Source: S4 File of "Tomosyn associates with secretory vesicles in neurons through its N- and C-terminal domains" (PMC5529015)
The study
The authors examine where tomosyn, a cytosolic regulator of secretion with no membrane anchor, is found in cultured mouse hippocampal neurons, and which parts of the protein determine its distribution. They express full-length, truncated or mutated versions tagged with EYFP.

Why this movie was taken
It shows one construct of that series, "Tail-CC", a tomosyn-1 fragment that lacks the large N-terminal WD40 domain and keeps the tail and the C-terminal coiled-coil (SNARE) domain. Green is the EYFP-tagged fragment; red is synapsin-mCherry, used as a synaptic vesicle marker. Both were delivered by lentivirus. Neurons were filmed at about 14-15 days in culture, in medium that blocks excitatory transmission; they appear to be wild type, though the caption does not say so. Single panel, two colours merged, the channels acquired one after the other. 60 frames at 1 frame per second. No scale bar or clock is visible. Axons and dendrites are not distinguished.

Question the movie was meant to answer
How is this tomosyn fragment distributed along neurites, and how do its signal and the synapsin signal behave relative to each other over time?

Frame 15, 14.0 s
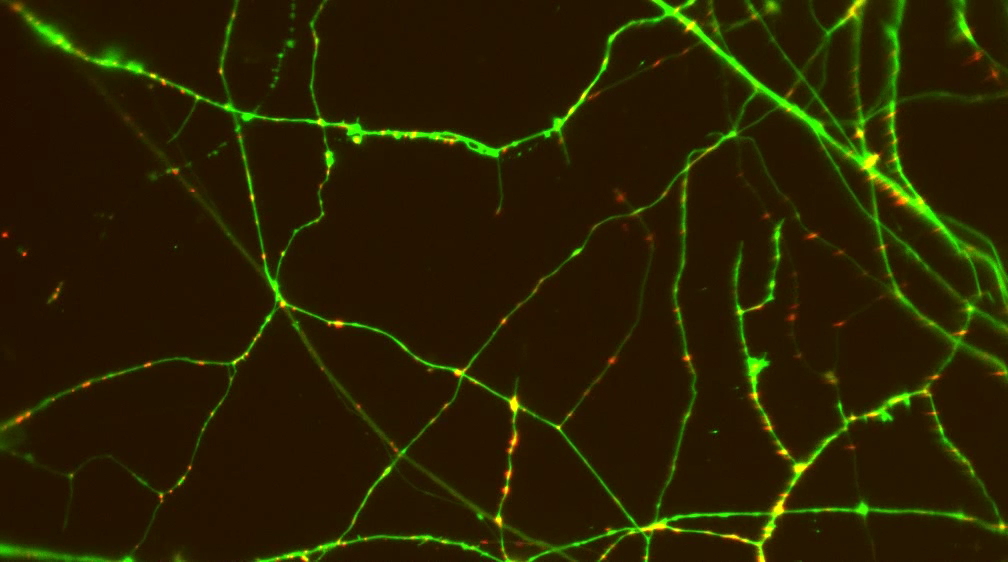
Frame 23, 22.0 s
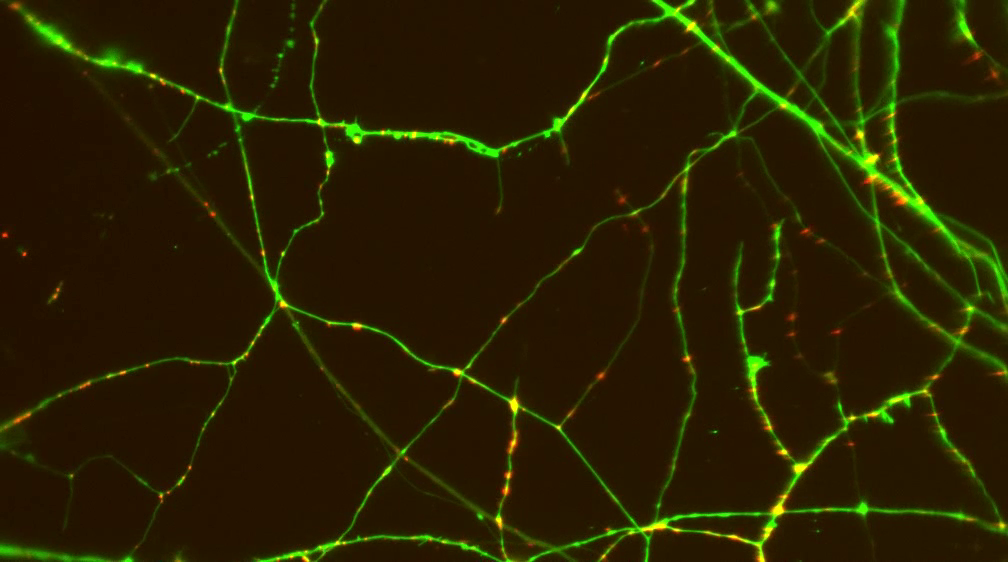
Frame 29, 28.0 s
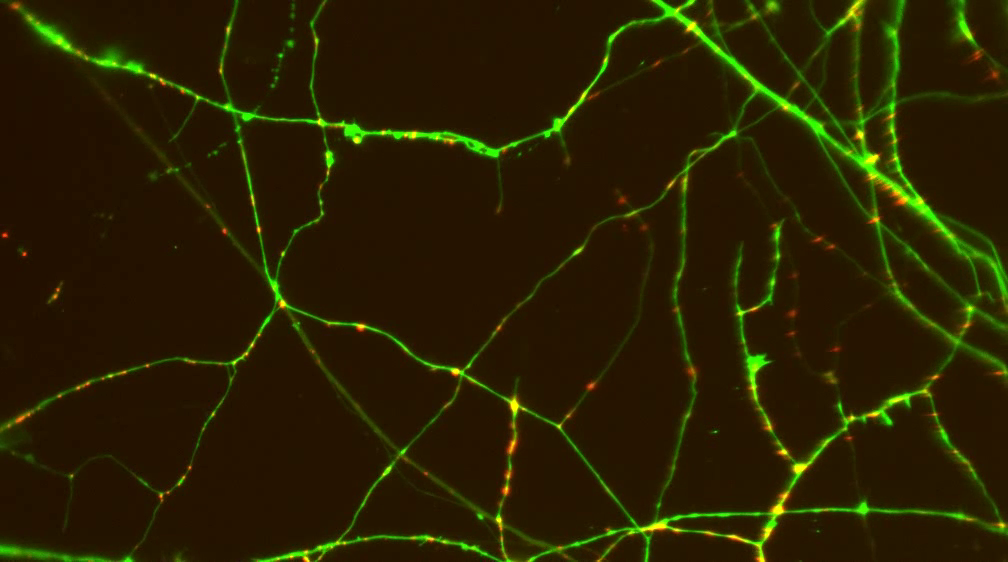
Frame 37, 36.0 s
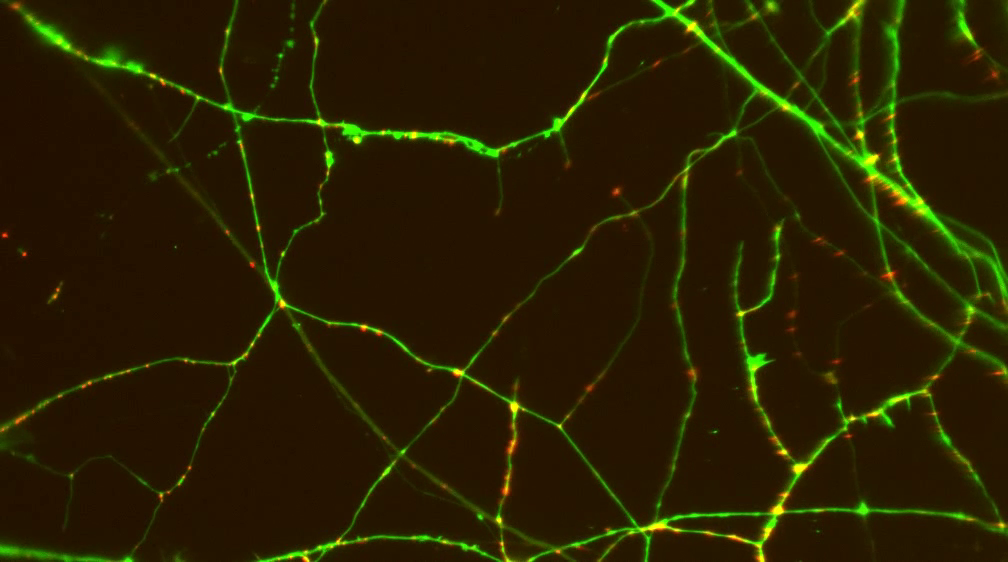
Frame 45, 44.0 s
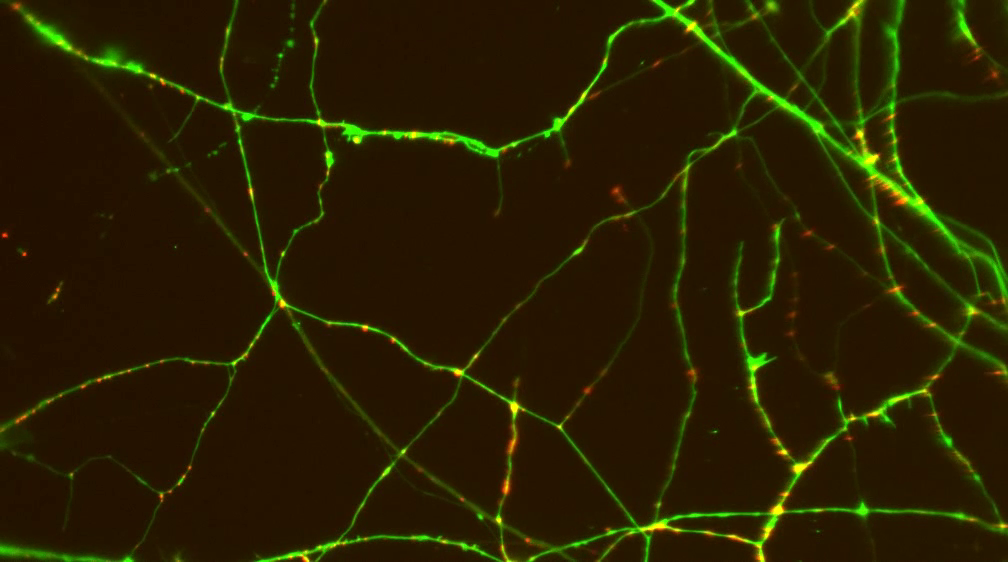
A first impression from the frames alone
A bouton-like cluster relocates in two instalments to the same new stopping site. Seen: a packet joins a bright cluster at about 15 s, and synapsin leaves its far side and stops a short distance on by 18 s. The two spots then keep nearly the same spacing for over 30 s. At about 53-55 s the remaining cluster leaves and joins the first at that stop, leaving the old site nearly empty. Inference: the stop is probably a preferred docking site, or the earlier arrival made it one, since two separate departures end at the same place. The notes report both moves but not that they share a destination and empty the old site.

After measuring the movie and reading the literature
Two vesicle clusters end at one stop
On one thin neurite, a vesicle packet crossed a bright cluster and halted just beyond it, and about half a minute later most of what remained of that cluster moved to the same place and joined it, leaving the old spot empty; this looks like ordinary stop-and-go vesicle traffic, and one example cannot show that the stop is special.

Untested first: nothing in this movie identifies a docking site, and the movie ends 4 s after the final merge. The automated recurrence tests did not recognise the example as a return.

What is seen, on one neurite, is real. A packet carrying synapsin and Tail-CC leaves y=288 at frame 13, meets the bright cluster at 316 at frame 16, and a spot emerges beyond it and halts at 333.5-334.7. At frames 54-56 the cluster runs to the same place; the joint spot ends at 334.2, and the old site loses 98% of its signal. Drift is at most 0.15 px and neither move is a splice.

The first reader's account needs four corrections. The bright cluster was not the net source of the first arrival: it changed by 2%, while site 288 lost about what 334 gained. Before the final move, part of the cluster went backward and stopped at 286-289, so the emptying was two-way. The spacing was not steady, ranging from 13 to 21 px, because the forward spot wandered 7 px back and returned. And faint spots had turned or rested at 335 earlier, so the stop was not clearly new.

The best description is stop-and-go packet traffic. Whether the stop is a place or simply the packet already there cannot be told. The forward spot's unaided return favours a place. The second arrival's collision with a resident spot favours contact. On this neurite 4 of 5 arrivals fell on earlier resting positions, but up to half the segment had been occupied by then; with a 2 px tolerance this is near chance. Across fields, returns to vacated places exceed a local null in the main movie at every setting. In S2 they do so only at looser settings, in CC at all, in S1 at one of four and in S3 at none.

The paper already reports that moving puncta frequently stop at immobile structures and split or join, and its Tail-CC kymograph shows a spot running to a faint stationary one and staying there. Sequential and shared pausing of synaptic transport packets has been measured against simulation (PMC3103415); merging, shedding and skipping terminals are described too (PMC2908741). What remains new is one illustrative event: a cluster emptied in both directions within a minute.

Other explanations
(a) A joined B because it met B, with no special place: about 35% for the second stop. For: B was at 334 when A arrived and the final signal is their sum (4025+3228, then 7014). Against: B returned to 334 alone. One event cannot separate these. (b) The first arrival made the site: weakened by the faint earlier visits; about 10%, untested. (c) Coincidence on a short, crowded segment: about 30%; 19-53% of the segment had already been occupied by the time of each arrival. (d) A mature bouton relocating: no marker supports it; about 5%. (e) Local stretching or sliding of the neurite: A and B co-move partly in frames 18-53 (r=0.60); the third bead's r=-0.28 is unreliable because its window picked up other spots. May explain the 7 px wandering, not the 16-17 px moves that empty a site. (f) Drift, focus or compression: under 3%. Causes overlap, so these do not sum to one.

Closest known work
Nearest: PMC3103415 (passages opened). In 7-8 DIV neurons individual PTVs pause repeatedly at one site, several pause at one site in sequence or together, and STV/PTV pause sites coincide more often than in simulations. Same: sequential arrivals at one stop, and more stopping where another vesicle is paused. Differs: Bassoon/synaptophysin, younger cells, 10 s frames. Also opened in part: PMC4049477 (STVs pause at predefined axonal sites; sites labile over hours) and PMC2908741 (packets merge with and are shed between terminals, and can skip terminals). Not readable: PMC6674732 (Sabo 2006), known only by citation. Abstract only: PMC7578807. Left as new: only the example itself, one cluster emptied within 60 s in both directions with Tail-CC aboard; not found in the passages read.

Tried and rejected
Hop test: hops end where synapsin was already brighter (283 hops, mean rank 0.66, p=8e-9; S3 not significant), but it returned no hop from the beaded neurite, so it failed its positive control. Vacancy-return test and three looser settings (pooled 53 of 221 vs 31.3, 109 of 367 vs 58.4, 85 of 329 vs 43.3): every setting found the same two arrivals on this neurite (frames 19 and 31, the second being B's drift), classed both as NEW, and missed the return to 288. They therefore do not confirm this example, and loose settings may count flicker as return. Montage: some hits are clear returns (main y230 x805; S2 y421 x209), others crowding or passing packets. Arrivals are not independent and each construct is one field, so p values are indicative. Not runnable: marker staining at the two stops, later fate of the joint spot (movie ends 4 s after the merge), physical distance (objective and scaling unknown).

